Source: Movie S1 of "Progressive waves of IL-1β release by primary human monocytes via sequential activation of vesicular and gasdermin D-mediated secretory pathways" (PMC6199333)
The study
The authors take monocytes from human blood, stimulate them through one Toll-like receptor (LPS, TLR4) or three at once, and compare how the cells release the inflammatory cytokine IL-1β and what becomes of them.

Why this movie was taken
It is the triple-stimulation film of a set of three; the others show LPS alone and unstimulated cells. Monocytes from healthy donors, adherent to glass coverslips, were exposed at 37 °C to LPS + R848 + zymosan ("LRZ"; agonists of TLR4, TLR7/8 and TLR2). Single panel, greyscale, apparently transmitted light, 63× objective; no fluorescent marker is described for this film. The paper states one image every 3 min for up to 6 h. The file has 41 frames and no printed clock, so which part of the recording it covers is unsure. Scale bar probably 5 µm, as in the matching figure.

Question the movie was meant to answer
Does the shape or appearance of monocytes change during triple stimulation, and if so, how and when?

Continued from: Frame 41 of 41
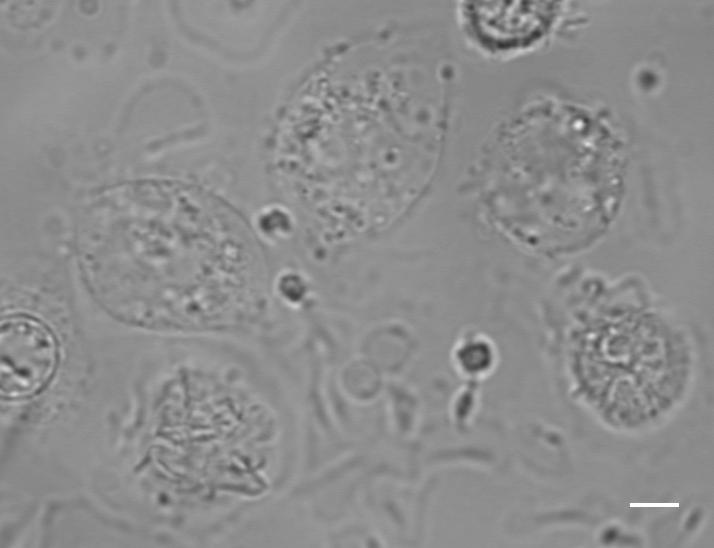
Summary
Monocytes sense LPS, R848 and zymosan through TLR4, TLR7/8 and TLR2. From other work, this signalling induces pro-IL-1β, and inflammasome caspase-1 can mature it and open gasdermin D pores; single TLR ligands can make primary monocytes release IL-1β without pyroptosis (PMC10639122). The film shows only the cells' form.

Most monocytes began ruffled and attached, replacing their folds nearly every interval, which needs ATP and working actin. The upper-middle cell, already nearly fold-free at frame 1, showed a sharp round body, probably its nucleus, by frame 3 (about 6 min after the first frame if every 3-min image was kept) and became a flat ghost by frame 9 (24 min). It then stayed inert. No new ghost formed for about 27 frames. The left cell, long polarised without travelling, lost its ruffles at frames 35–36 (102–105 min) and opened by frame 37. The upper-right cell lost its folds at frame 38 (111 min), emptied by 39 and swelled. The left-edge cell, flat with a round nucleus for most of the film, lost its granular sheet at frame 38 and probably also lysed, but its nucleus persisted. The lower-left and lower-right cells still ruffled at frame 41 (120 min). If the 41 frames span the full 6 h, each interval would be 9 min and all times three times longer.

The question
Partly. Shape changes clearly: ruffled monocytes lose their folds, then become pale, smooth-edged, swollen ghosts with scattered granules. This happens in three of the seven monocytes in view and probably begins in a fourth. Frames 2–9 show the first case, frames 34–41 the left cell and frames 37–41 the upper-right cell. The step from dense to emptied takes only one or two intervals in the last two; the whole change takes roughly 10–25 min at the stated interval. Onset is uneven: one early cell, then three within frames 36–38. Shape fits lytic death such as pyroptosis, but membrane leakage, gasdermin D and IL-1β were not imaged. Time since stimulation is unknown and few cells are visible. In two companion films (S2, S3), whose conditions I could not confirm, no new flat ghost forms: two of three S2 cells bleb and shrink into compact balls, and S3 cells stay active. They would support attribution to triple stimulation only if they are the LPS and unstimulated controls.

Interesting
1. The nucleus may follow different timetables. The first cell's round body vanished within four intervals of appearing and the left cell's oval within one, but the left-edge body was visible from about frame 3, had a smooth circular rim by frame 13 and only grew coarsely clumped from frame 34. In companion film S4 (condition unconfirmed), a ballooned cell keeps a round inner body for more than 30 frames. In pyroptotic mouse macrophages the nucleus rounds and condenses as the membrane becomes permeable (PMC6294780). Nuclear breakdown may be variable, or the left-edge cell lysed late. Confidence is moderate. Test: image a DNA dye, labelled lamin and an impermeant dye together.

2. Ghosts may hold their swelling because the membrane has not fully ruptured. The first stayed near 19 by 22 µm to the end. In pyroptotic macrophages, blocking NINJ1-driven rupture preserves ballooned shape after the cells have lost viability (PMC9754625). Attached membrane could also set their size, since the left ghost fills much of the ground its body and sheet had covered. Confidence is low to moderate. Test: micropatterned adhesion, osmotic protectants, and NINJ1 inhibition with LDH release.

3. Smooth pauses are often reversible: the upper-right and lower-right cells recovered repeatedly. Lysis may therefore be a late, abrupt commitment, and its late clustering could mean a shared threshold, signals between neighbours or chance. Confidence in recovery is high, in commitment and clustering low. Test: follow actin, calcium and caspase-1 reporters with dye entry in many cells.

